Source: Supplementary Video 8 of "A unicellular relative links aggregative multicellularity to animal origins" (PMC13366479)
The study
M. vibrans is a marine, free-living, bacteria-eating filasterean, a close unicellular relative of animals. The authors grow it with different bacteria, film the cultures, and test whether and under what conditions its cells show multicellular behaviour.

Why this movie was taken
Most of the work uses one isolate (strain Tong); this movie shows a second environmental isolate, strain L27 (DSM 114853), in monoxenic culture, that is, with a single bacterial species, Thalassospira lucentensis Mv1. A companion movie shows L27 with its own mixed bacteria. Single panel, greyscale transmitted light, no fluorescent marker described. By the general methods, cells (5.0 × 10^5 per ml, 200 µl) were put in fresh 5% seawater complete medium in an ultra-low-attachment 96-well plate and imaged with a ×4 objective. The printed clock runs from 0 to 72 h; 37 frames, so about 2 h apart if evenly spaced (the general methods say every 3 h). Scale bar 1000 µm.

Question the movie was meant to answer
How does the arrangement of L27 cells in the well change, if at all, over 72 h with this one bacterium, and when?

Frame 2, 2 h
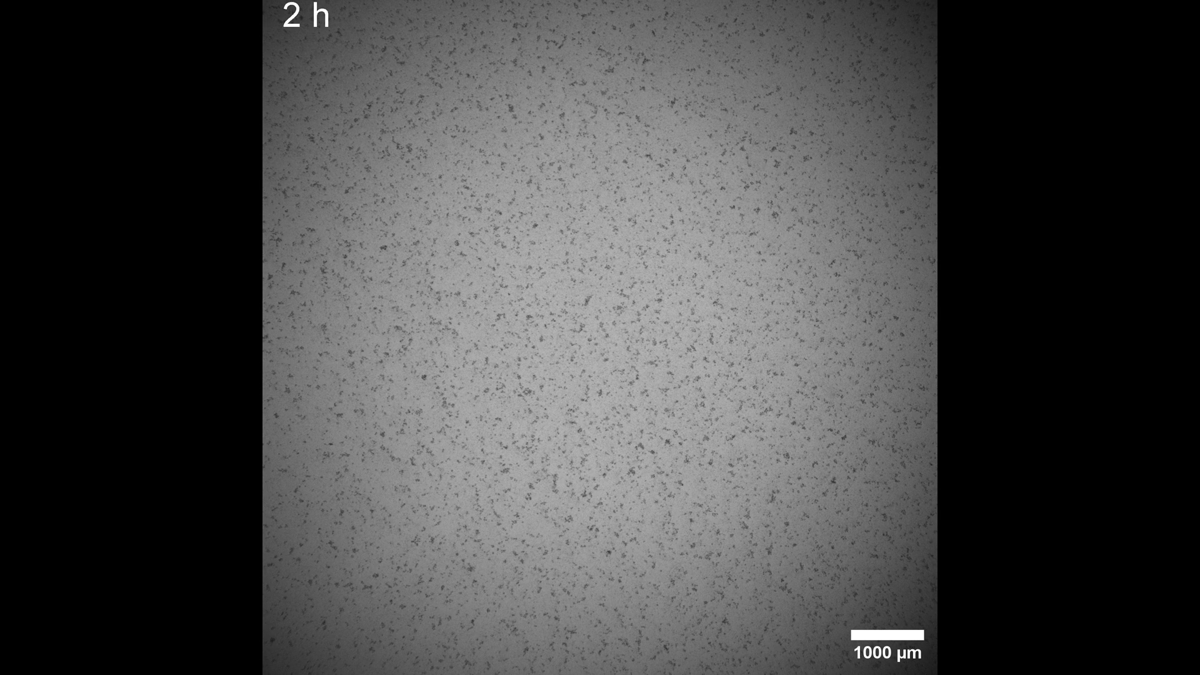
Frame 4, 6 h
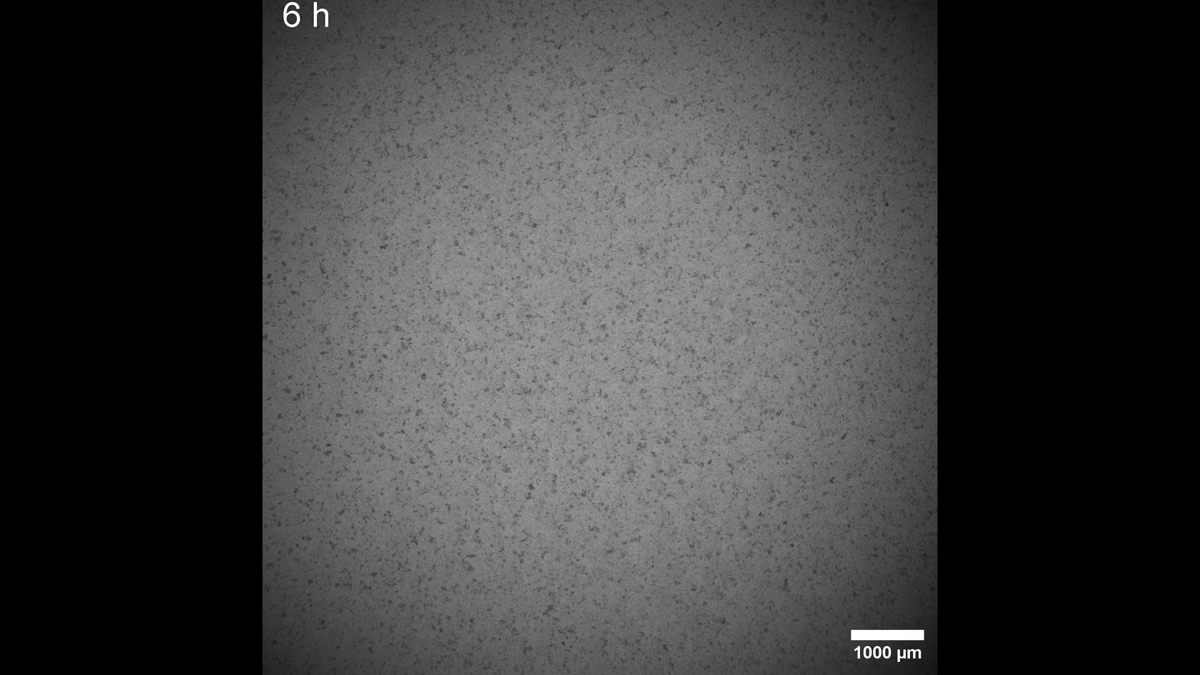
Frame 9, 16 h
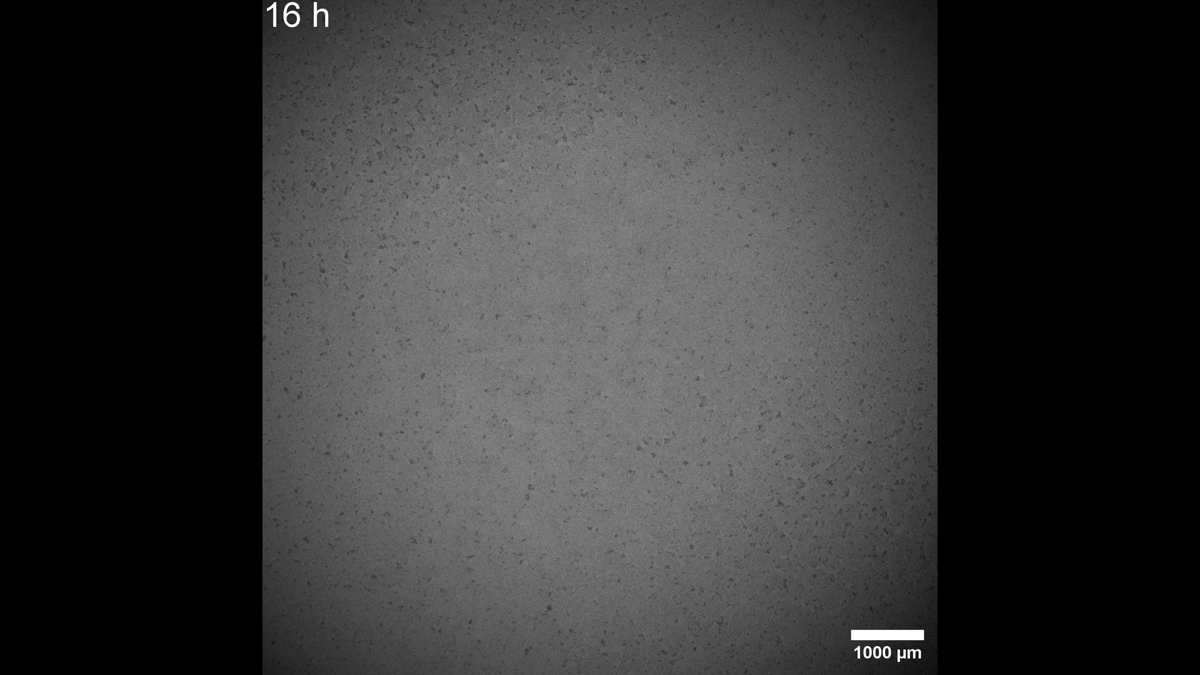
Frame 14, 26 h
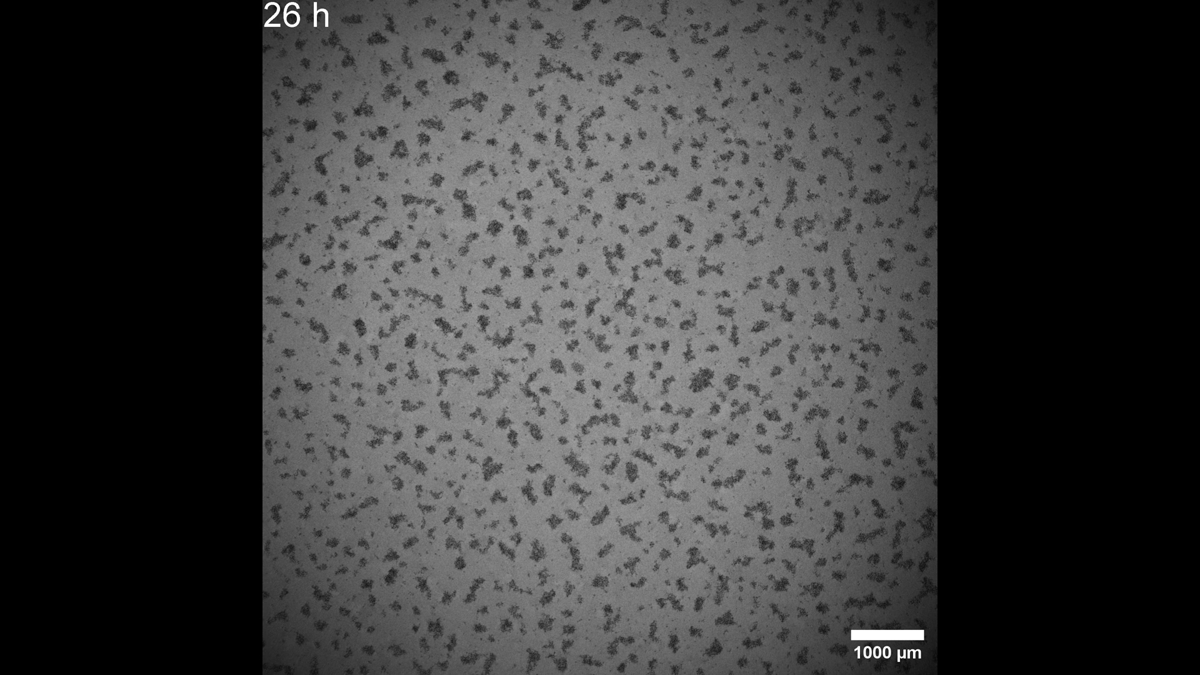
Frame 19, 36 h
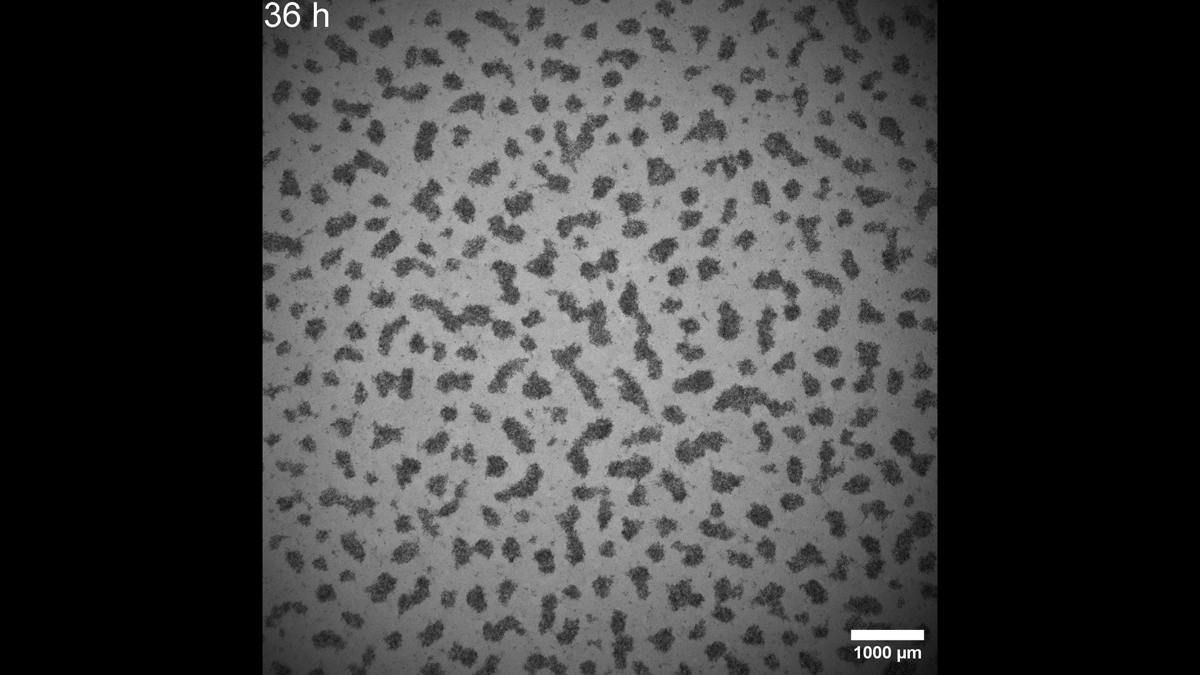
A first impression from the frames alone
Aggregates abruptly look smaller and paler between 22 and 24 h, then regrow. Seen: coarsening is not monotonic. At 22 h the clumps are dark, lobed and broad. At 24 h they are thinner, smaller and paler across the whole field, and they regain roughly their 22 h size only by about 28 h. The notes went straight from 20 h to 26 h and did not explain this. Inference: L27 aggregates may have contracted together, partly come apart and re-aggregated, or the plate may have been disturbed or refocused. If biological, young aggregates would be reversible, or would pass through a loose stage and then a tight one. Caveat: a focus or illumination step would also act on the whole field at once, and I could not match individual clumps between 22 and 24 h with confidence.

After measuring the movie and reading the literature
No shrinkage at 24 h: aggregates grow steadily
In this one film the clumps of Ministeria cells do not shrink or fade between 22 and 24 hours; they keep growing, and the apparent dip comes from comparing tiles on two separate contact sheets.

The question was whether young aggregates of Ministeria vibrans L27, fed one bacterium, shrink and pale together between 22 and 24 h and then regrow, which would suggest that early aggregates are reversible. In this one well they do not.

The decoded frames show smooth coarsening. From 20 to 28 h, in 2 h steps, dark area fraction is 0.117, 0.149, 0.175, 0.203 and 0.229; mean clump size is 35, 53, 81, 118 and 158 pixels; clumps become fewer and darker at every step. A second segmentation agrees for 22 to 24 h at 4 of 4 thresholds, and 16 of 16 tiles gained area. Of 252 clumps, 99 could be matched locally, against 11-12 by chance. Their median area rose 18%; 13 of 99 lost some area, none more than a fifth. The 153 unmatched clumps are covered only by the field and tile measures. The same code scores an artificially thinned or paled 24 h frame below 22 h, and detects the movie's real early fading and late fall in area. It is less sensitive to pure blur, but dark-core area and fine contrast show no focus step.

The dip follows layout, not culture time. The 22 h frame was the last tile of one contact sheet and the 24 h frame the first of the next. Rebuilding those sheets reproduces the impression. Shifting by one frame makes 24 h look bold and 22 h look thin. In all four calls with both full-field frames on one sheet, 24 h is larger. In rebuilt sheets the tile pixels carry no dip, wherever the tile sits and whether PNG or JPEG. So the error most likely arises in viewing a large sheet. That last step is inference: the original sheets could not be measured.

None of three comparable movies shows a fall in clump size after onset. Slight falls in thresholded area occur in xenic L27 (18-22 h) and in aphidicolin-treated Tong, with clump size rising. No replicate well of monoxenic L27 exists to test.

The paper says that Tong aggregates form from about 18 h, grow and merge, and that monoxenic L27 makes larger aggregates than xenic L27. No passage read mentions a dip. Its L27 curve, Fig. 6i, could not be opened, so that check is missing. Continued growth is the ordinary result; mergers were not tracked individually. A loosening that comes and goes inside 2 h cannot be excluded, but nothing suggests one.

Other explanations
(1) Reversible contraction or partial disaggregation then re-aggregation: needs a fall in area, size or darkness at 22-24 h. Against: all rise, 4 of 4 thresholds, 16 of 16 tiles. For: only 13 of 99 matched windows lost some area, as in unequal growth or mismatch. Under 1%.
(2) Focus or illumination step: needs a drop in dark-core OD, sharpness or brightness. None. Under 1%.
(3) Plate disturbance: needs a drop in frame-to-frame similarity. Registered correlation is 0.62, within neighbours at 0.59-0.72; the shift is about 3 px, as elsewhere. Under 1%.
(4) Sheet resampling or JPEG: needs a dip in sheet pixels. None in rebuilt sheets.
(5) A dip and recovery between frames: cannot be tested at 2 h sampling.

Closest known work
PMC13366479 (source, passages opened): Tong aggregates form from about 18 h, continue to grow, and small ones merge into large ones. Same: steady growth after onset, here in L27. Different: strain. PMC3870316 (passages opened): Capsaspora amoebae form aggregates that become compact; no dip reported in the passages read. PMC13171883 (not opened; title and opening only): lipid-induced Capsaspora aggregation through filopodia retraction. Nothing is left as new.

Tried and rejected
Nearest, antialiased and minimum-filter resizing and PNG or JPEG sheets as the source of the dip: none makes one in the pixels. Focus, illumination, drift: no step. One script failed on a correlation-length step and was rerun without it. Side notes, not the finding: dark-object signal fades at 4-14 h before clumps appear; at 64-72 h thresholded area falls while clump OD rises (0.554 to 0.598). Tightening versus a focus change was not separated there.

